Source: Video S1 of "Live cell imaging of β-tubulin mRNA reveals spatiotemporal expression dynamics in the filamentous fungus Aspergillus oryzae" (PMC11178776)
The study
The authors image living hyphae of the yellow Koji mold Aspergillus oryzae, whose cells are elongated and contain many nuclei, to learn about its microtubules and about when and where the mRNA for β-tubulin, a microtubule component, is present.

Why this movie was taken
It is part of the basic description of microtubules in untreated cells, and covers the basal region of the hypha; companion movies cover the middle and apical regions. The strain carries EGFP-tagged α-tubulin AtuA (green, microtubules) and mCherry with a nuclear localization signal (magenta, nuclei). It was grown in CD medium at 30°C for 20 h. Single panel, an enlarged area of a larger field, taken by widefield fluorescence with computational clearing. Images were taken every 2 s; the printed clock runs from 00:00 to 00:28 (read as min:s). Scale bar 3 µm. No label in the frames marks any structure or the direction of the hyphal tip.

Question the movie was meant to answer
How do the labelled microtubules behave over about half a minute in the basal region, and does anything about them change?

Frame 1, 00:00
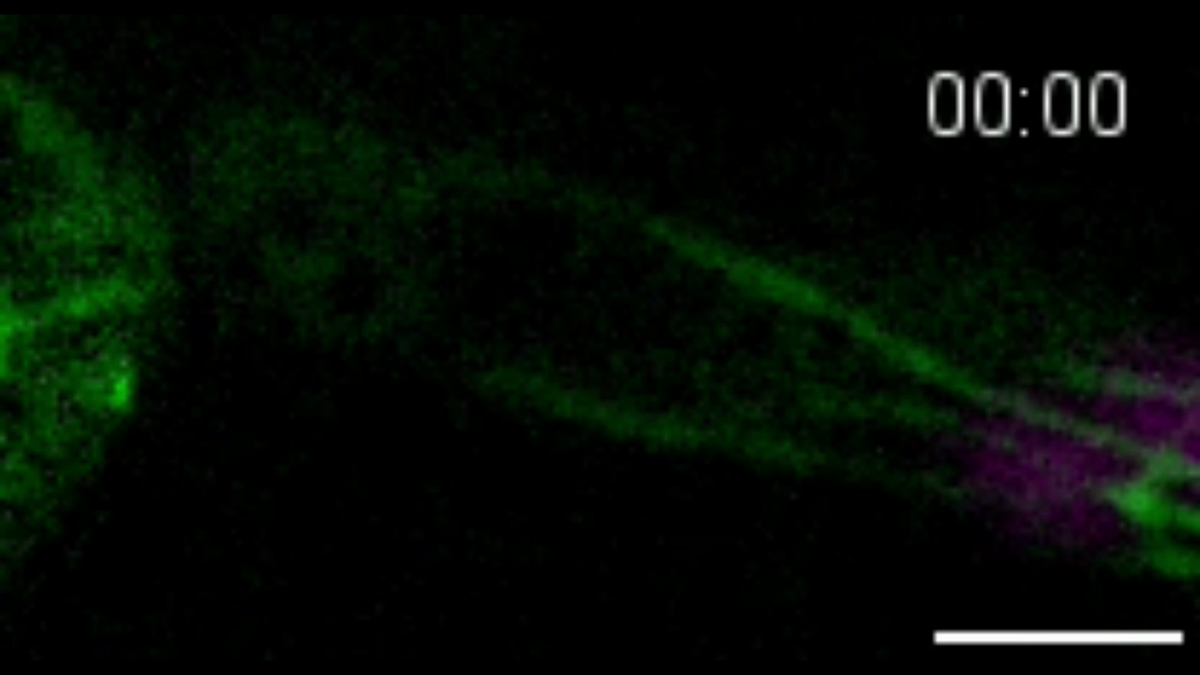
This is an older, basal stretch of an *Aspergillus oryzae* hypha, a walled tube holding many nuclei in a shared cytoplasm and divided by perforated septa. Its microtubules are polymers of α/β-tubulin that serve as tracks for motors moving nuclei, endosomes and other cargo. In related fungi they grow from spindle pole bodies on nuclei and from organizing centres at septa, and their plus ends switch between growth and shrinkage, often by micrometres within seconds. Sampling every 2 s should show whether polymers in this non-growing region still turn over. EGFP-AtuA reports both polymer and free tubulin, so a growing end should appear as an extending line.

At the start, one compartment carries several long microtubules or bundles along the hyphal axis, converging on a region with nuclear mCherry, where they may be anchored or simply pass by. Two fade out several micrometres from the nuclei, either at true ends or by leaving focus. Tubulin-poor areas between them are probably vacuoles, common in basal cells. Across a dark gap, probably a septum, a neighbouring compartment has a brighter tubulin haze, a thick filament reaching toward the boundary and a compact bright spot near its edge: perhaps a short or end-on microtubule, or a septal organizing site. One frame cannot tell which ends are dynamic.

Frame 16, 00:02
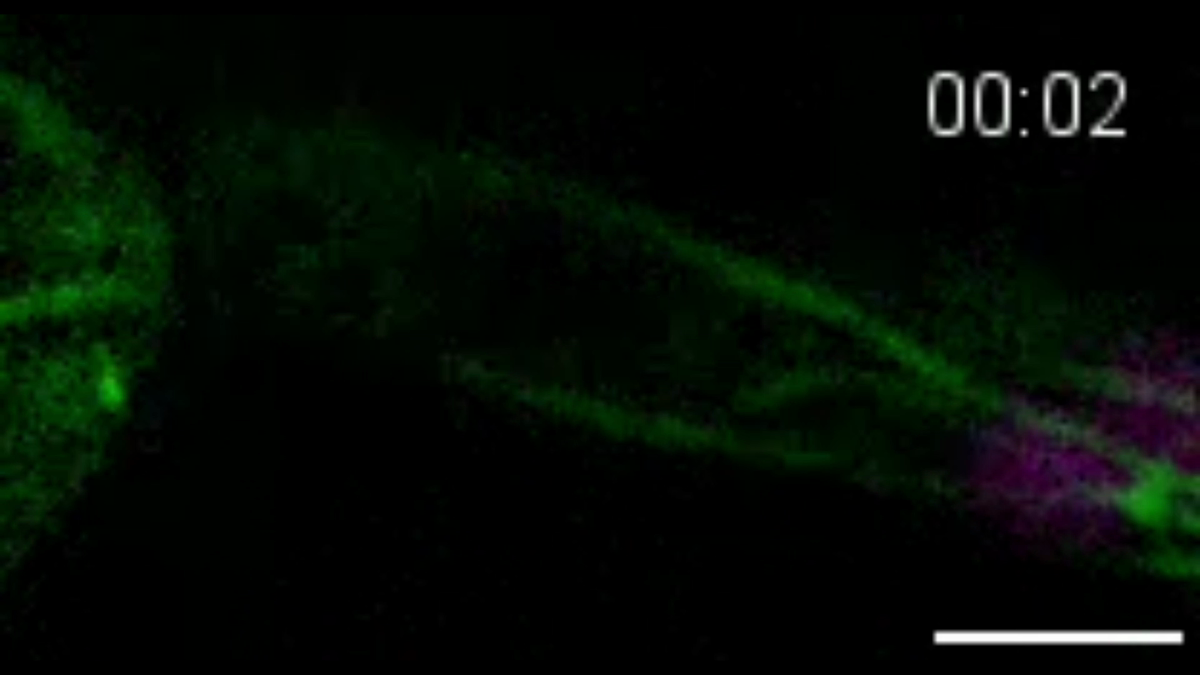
The microtubules in this basal compartment are already being rearranged within one 2 s interval, although the overall array persists. The short polymer between the two long filaments changes most. At first it ran nearly straight out from the nuclei; now that course is empty and a clearer line arches toward the upper filament, its free end more than half a micrometre farther from the nuclei. The swap suits one microtubule bowing sideways under a motor or cytoplasmic push, perhaps with some sliding or end growth, although two polymers trading places in focus could look the same.

The upper filament bows slightly too, by little more than a tenth of a micrometre, and stays continuous toward the nuclei, so it has been bent rather than rebuilt. The lower filament's faint end reaches about 0.4 µm farther out, which fits plus-end growth away from the nuclear region but is only one step.

Across the gap, the thick filament and bright spot persist with only small shifts, which suggests that the spot is not transient. The weaker haze beside the gap may come from image processing, so it is not evidence that free tubulin was used up.

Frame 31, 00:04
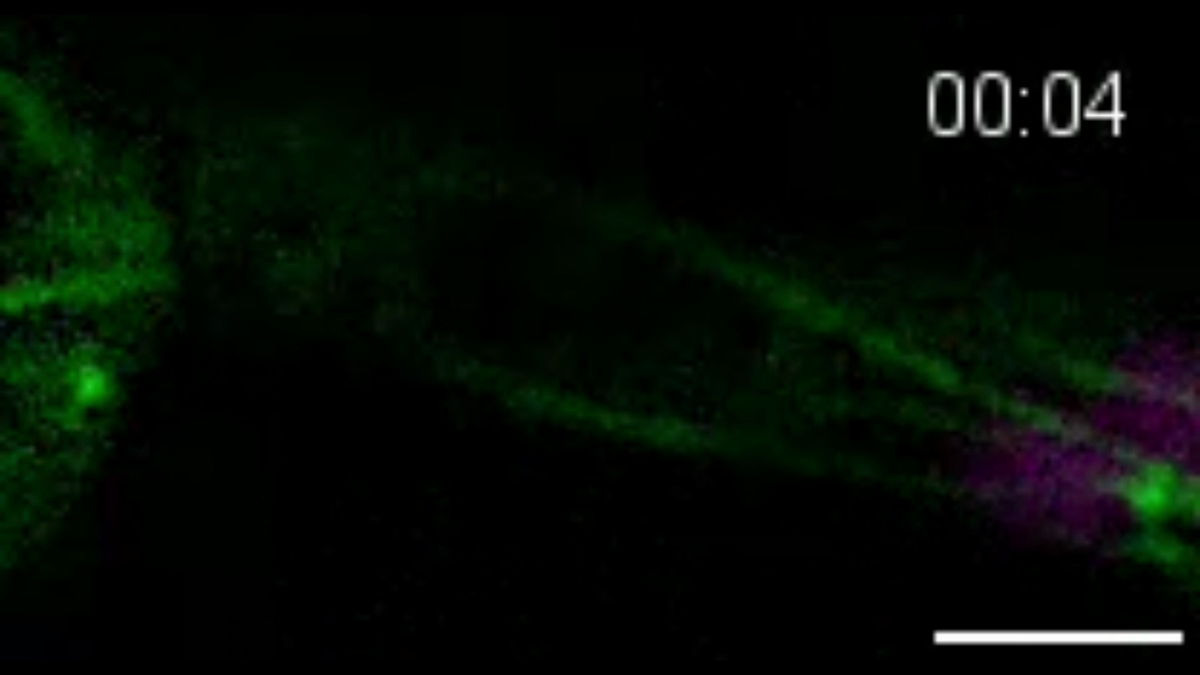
The short polymer between the two long filaments has sprung back from its arch. The curved line is gone and a fainter, nearly straight one, about 2 µm long, again lies on the course seen at the start, with its visible end most of a micrometre closer to the nuclei. An elastic microtubule released from a sideways push would do this. Catastrophe of the curved outer part, followed by recoil of what was left, remains possible, but the polymer as a whole has not disappeared.

The upper filament has straightened as well, so its bow was a reversible bend under a transient force, perhaps the same one. Its outer stretch has dimmed, from either end loss or a change in depth. The lower filament largely holds its position, and another line leading to the nuclei is now clearer, so the array persists while individual members change shape.

Across the gap, the thick filament now reaches the compartment edge more distinctly. The bright spot has rounded up and moved roughly a quarter micrometre inward, which favours a mobile short or end-on microtubule over a fixed septal site, without settling it.

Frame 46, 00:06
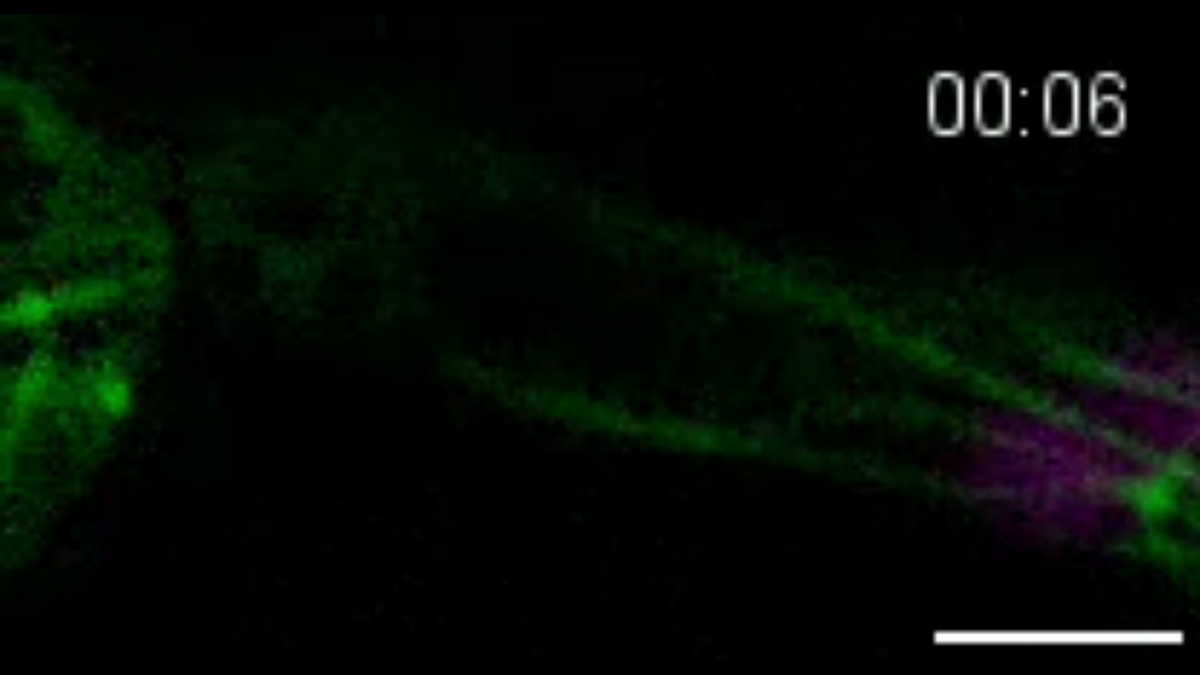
The microtubules in this compartment hold through this interval, including the short middle polymer, which stays on its straight course near the nuclei as a faint line about 2 µm long. Its persistence in this shape favours a microtubule that bends and recovers over one that was disassembled. The lower filament's outer end stays put, and its inner part can now be followed across the nuclear mCherry toward a bright tubulin focus at the nuclear edge. That would suit anchoring at a spindle pole body, but a crossing or bundle of microtubules remains possible. The upper filament shifts sideways by about 0.15 µm with little change of shape, so it is still being pushed or pulled.

Across the gap, the thick filament's stretch nearest the boundary has dimmed, through shrinkage or loss of focus, and a curved streak now appears deeper in that compartment. The bright spot has moved about 0.3 µm back toward the edge. This reversal weakens my earlier case against a septal site: a tethered, wobbling structure could also do this.

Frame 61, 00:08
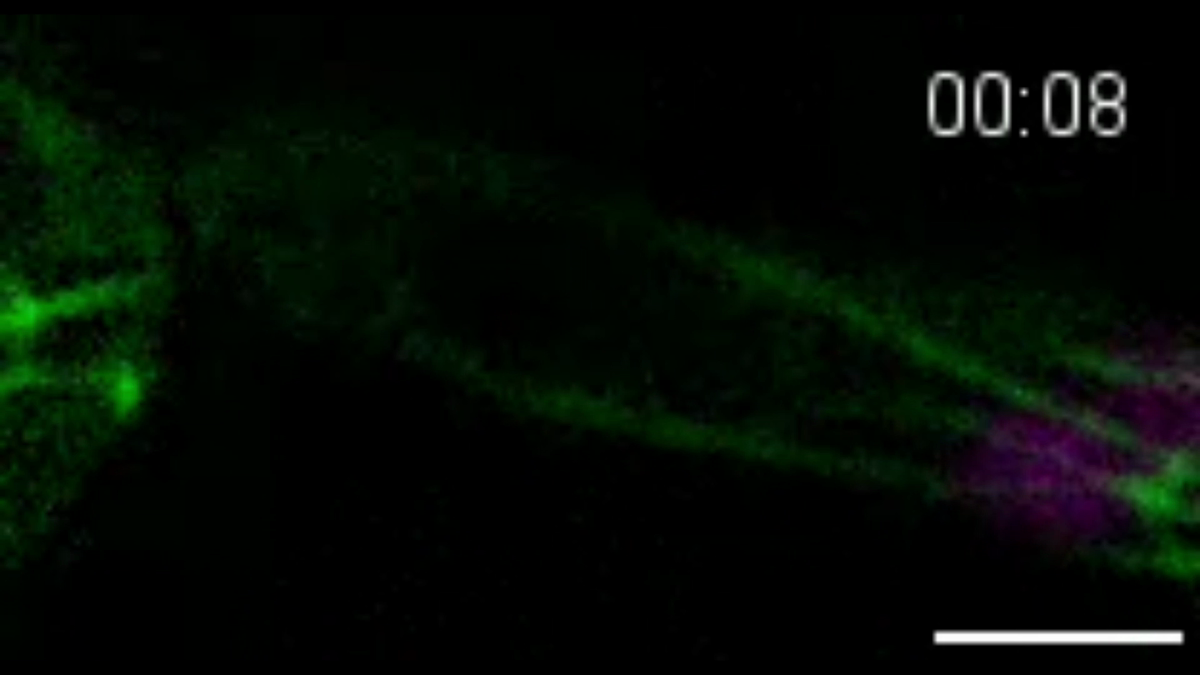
Microtubules in the neighbouring compartment reorganize most in this interval. The thick filament again reaches the edge as a crisp line, so its earlier dimming was probably a change of depth or brief end loss, not lasting disassembly. The curved streak deeper in that compartment is gone. In its place, a faint, nearly straight polymer runs toward the bright spot, perhaps the same microtubule swung into a new position. The spot stays near the edge but is now elongated. Its alignment with this line fits a microtubule end or a septum-associated organizing site better than a free fragment, although a faint stretch between them leaves the connection unproven.

On the nuclear side, the lower filament's faint outer end reaches roughly half a micrometre farther from the nuclei, compatible with plus-end growth or with tilting into focus. The upper filament drifts a further tenth of a micrometre sideways without a clear change of shape, while the tubulin focus at the nuclear edge persists, supporting a durable attachment or crossing there. The short polymer remains faint and straight on its course near the nuclei.

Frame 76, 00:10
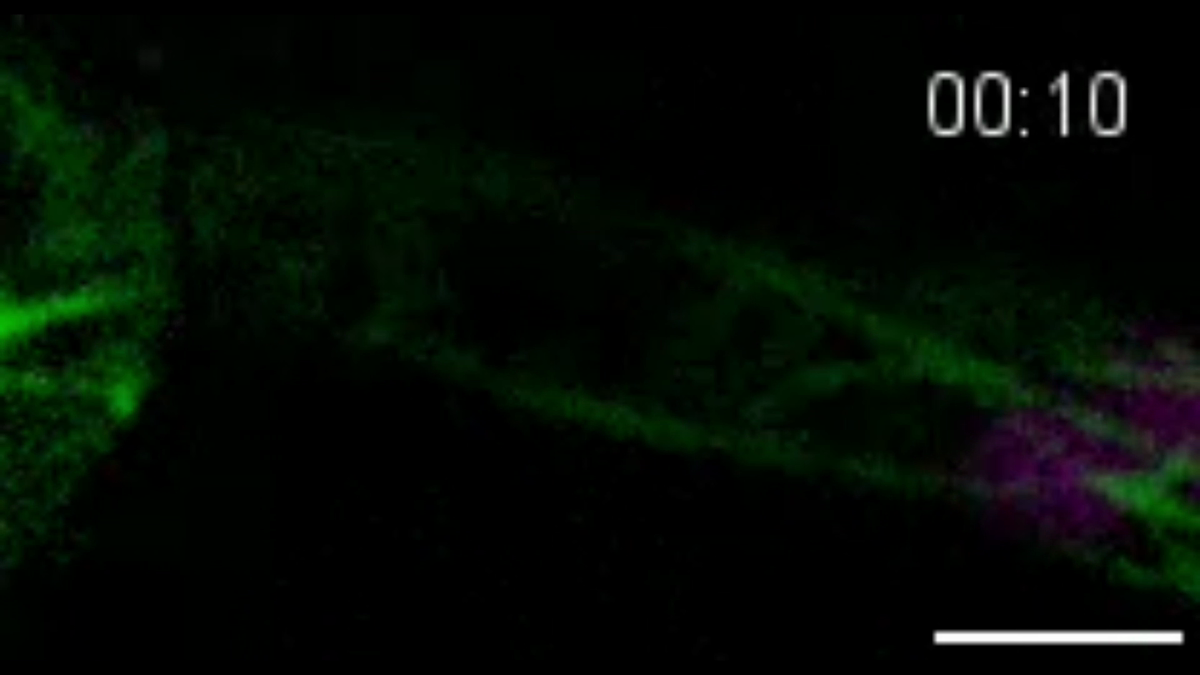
The short polymer between the two long filaments has bowed again. Its straight course near the nuclei is empty, and a line now arches against the upper filament, with its free end curving toward the lower filament. Roughly 3 µm of curved line became clear in 2 s, too much for plus-end growth, which in *Aspergillus nidulans* runs at about 0.1 µm/s as judged from EB1 comets (PMC3967960). As at 00:02, the straight and arched lines exclude each other, so one microtubule has most likely been pushed sideways, perhaps with some sliding or end growth.

The upper filament looks broader where the two meet, fitting overlap or transient bundling, though this contact cannot be told from a simple crossing. The lower filament's outer end is about another half micrometre or slightly more farther out, making steady elongation more plausible.

The tubulin focus at the nuclear edge now looks forked, as expected if microtubules diverge from a spindle pole body or cross there. Across the gap, the faint polymer now connects more continuously with the bright spot, strengthening that association.

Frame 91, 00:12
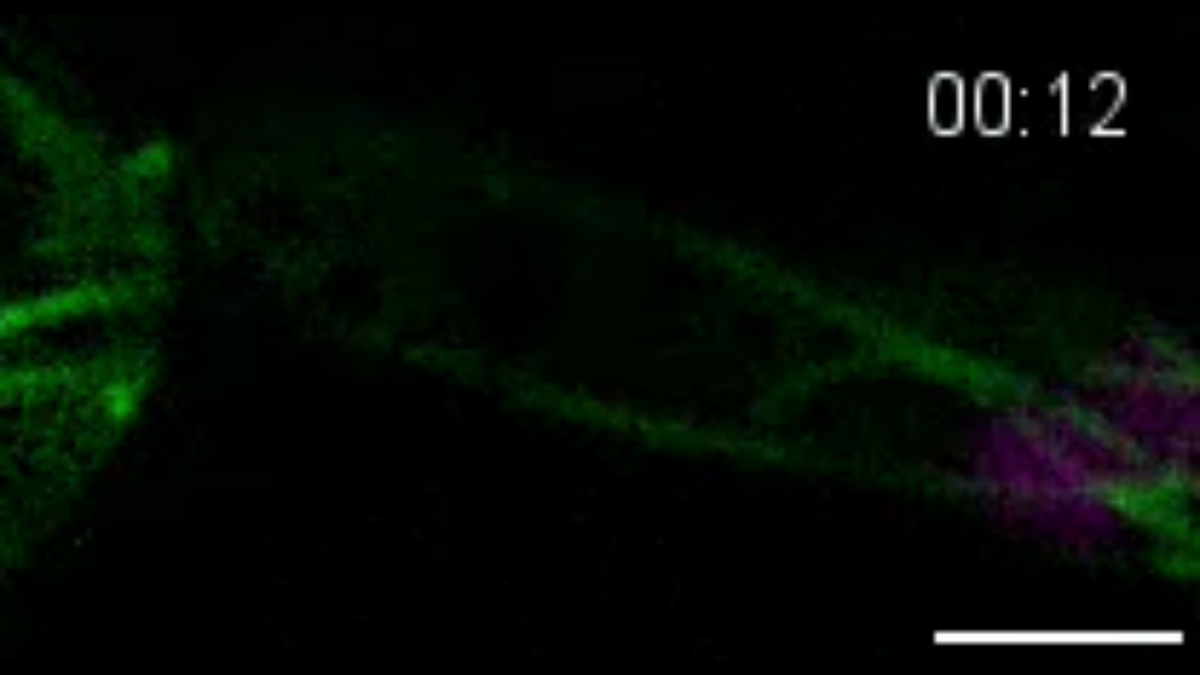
A second tubulin-rich spot has appeared at the edge of the neighbouring compartment, about 3 µm along the boundary from the persistent one, where there was only faint haze 2 s ago. It trails a short streak inward, so it may be a microtubule end reaching the cortex beside the probable septum, or one tilting into focus. New nucleation there is also possible, but one frame cannot show it. The first spot stays at the edge and the polymer leading toward it is more distinct, while the thick filament changes little.

On the nuclear side, the arched short polymer keeps its shape and reach, so whatever holds it against the upper filament lasts longer than the brief bow at 00:02. The lower filament gains little. Its outermost stretch is faint, but can still be followed slightly beyond where it ended 2 s ago, so this looks like a slow step in its advance rather than shrinkage. The tubulin focus at the nuclear edge persists but looks less forked, so diverging or crossing microtubules there are shifting.

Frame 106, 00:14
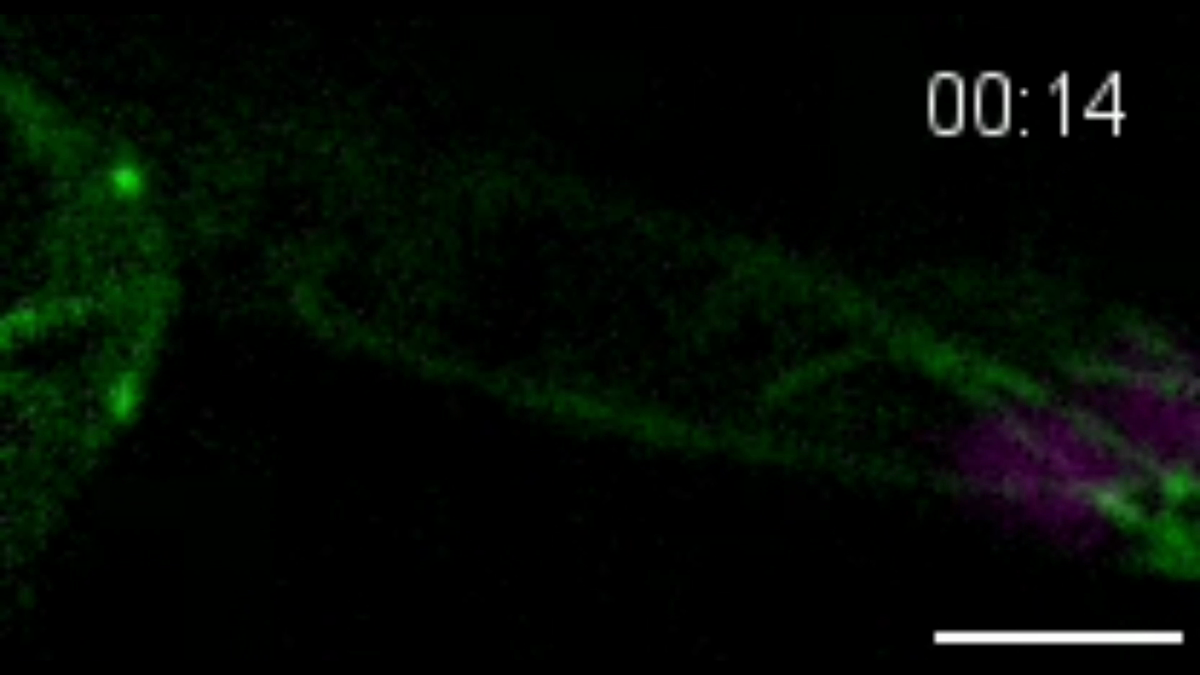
The lower filament keeps advancing toward the probable septum, and its tip now hooks sharply inward while still more than a micrometre short of the boundary, as though deflected by the cortex or a vacuole. Its end lies about half a micrometre beyond its reach 2 s ago. Since 00:06 it has gained nearly 2 µm, about a quarter of a micrometre per second, and each step has been added to a shaft that stayed visible. That pattern suits plus-end growth better than tilting into focus, which would have to unveil the polymer outward at a nearly even pace.

Across the gap, the newer edge spot has lost its trailing streak, become compact and bright, and moved about 0.4 µm inward. A microtubule turning end-on would explain this, as would a mobile short fragment. The older spot stays put but now leads into a new tubulin line along the boundary, reaching toward the middle of the septum, while the polymer that led to it from inside has faded. The thick filament's outer part has dimmed strongly, leaving haze near the edge: shrinkage or defocus.

The arched short polymer keeps its free end in place. At the nuclear edge, the bright strand has slipped about 0.3 µm toward the septum since 00:08, which hints at sliding within the bundle.

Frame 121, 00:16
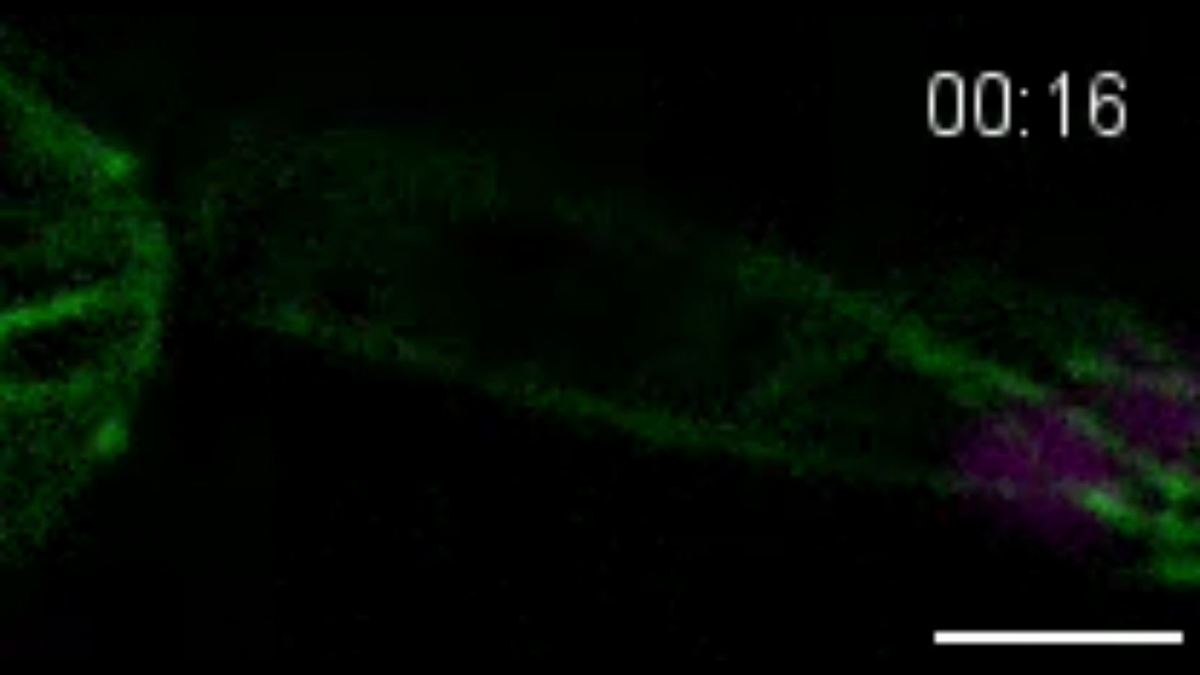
The lower filament goes on growing toward the probable septum. Its hook has gone, and its outer end now runs nearly straight about half a micrometre closer to the boundary. A hooked tip that straightens within 2 s fits elastic release of a bent polymer, and the added reach continues the pace of the last several seconds.

Across the gap, the new tubulin line along the boundary has become a rim. It first lit up beside the older spot and now reaches past the middle toward the newer one, as if microtubules were extending along the septal face, though tilting into focus could also reveal it. The thick filament is again a crisp line that meets this rim, so its 00:14 retreat was probably defocus rather than shrinkage. Both spots have dimmed. The older one has moved about half a micrometre along the edge, away from the newer one, which now caps a streak following the cell side. This suits mobile microtubule ends sliding on the cortex and weakens the case for fixed septal organizing sites.

The arched polymer has flattened and blurred without clear shortening. At the nuclear edge, the tubulin focus has opened into roughly parallel lines, favouring crossing or bundled microtubules there over a single spindle pole body.

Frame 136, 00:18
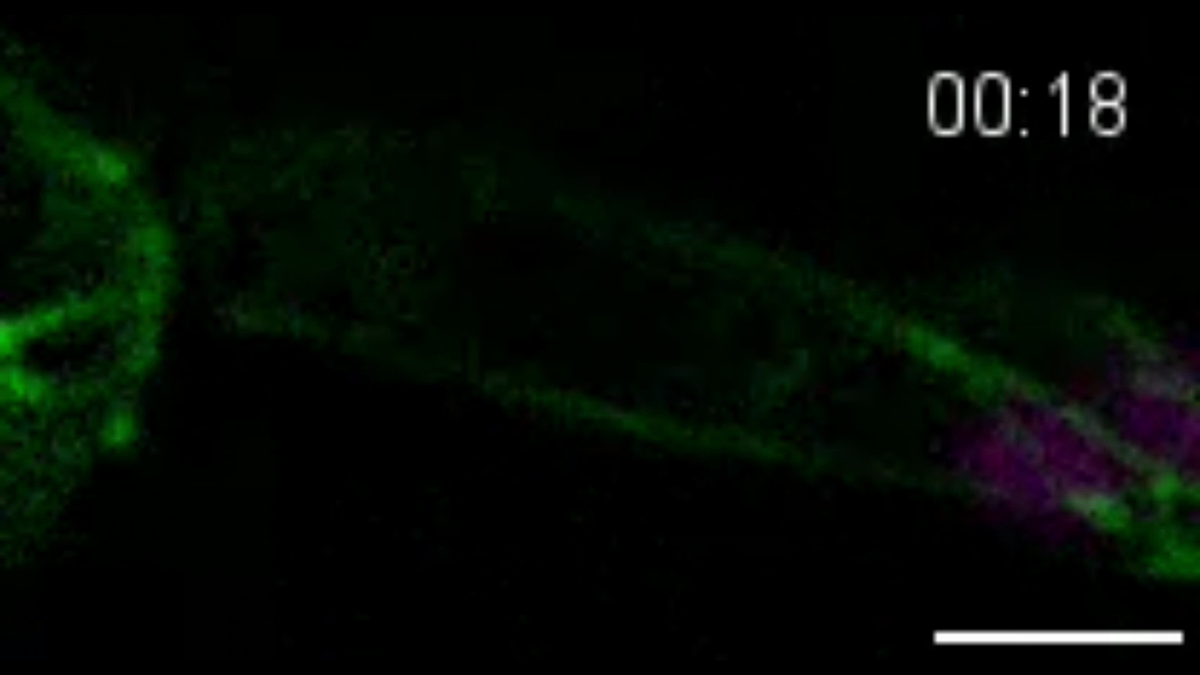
The lower filament's faint end lies another half micrometre nearer the boundary, the third such step in a row. One step could be refocusing, but the steady pace makes plus-end growth the better reading, and the tip is now close to the septum.

The short arched polymer has lost the stretch that joined it to the upper filament, while a faint patch remains at its outer end. Shrinkage from the free end would remove that part first, so depolymerization there is unlikely. Since the upper filament brightens near the nuclei, the missing stretch may have zipped up along it, though tilting out of focus also fits. The upper filament can be followed farther from the nuclei and runs as a continuous line across the nuclear mCherry, favouring passage over or under a nucleus rather than anchoring at its near edge.

Across the gap, the tubulin-rich rim has strengthened and the thick filament still meets it. The older spot now seems to continue into the rim, so it may be the end of a microtubule curving along the cortex. The newer spot is merging into its streak. Tubulin has brightened deeper in this compartment around a dark oval, probably a vacuole that microtubules skirt.

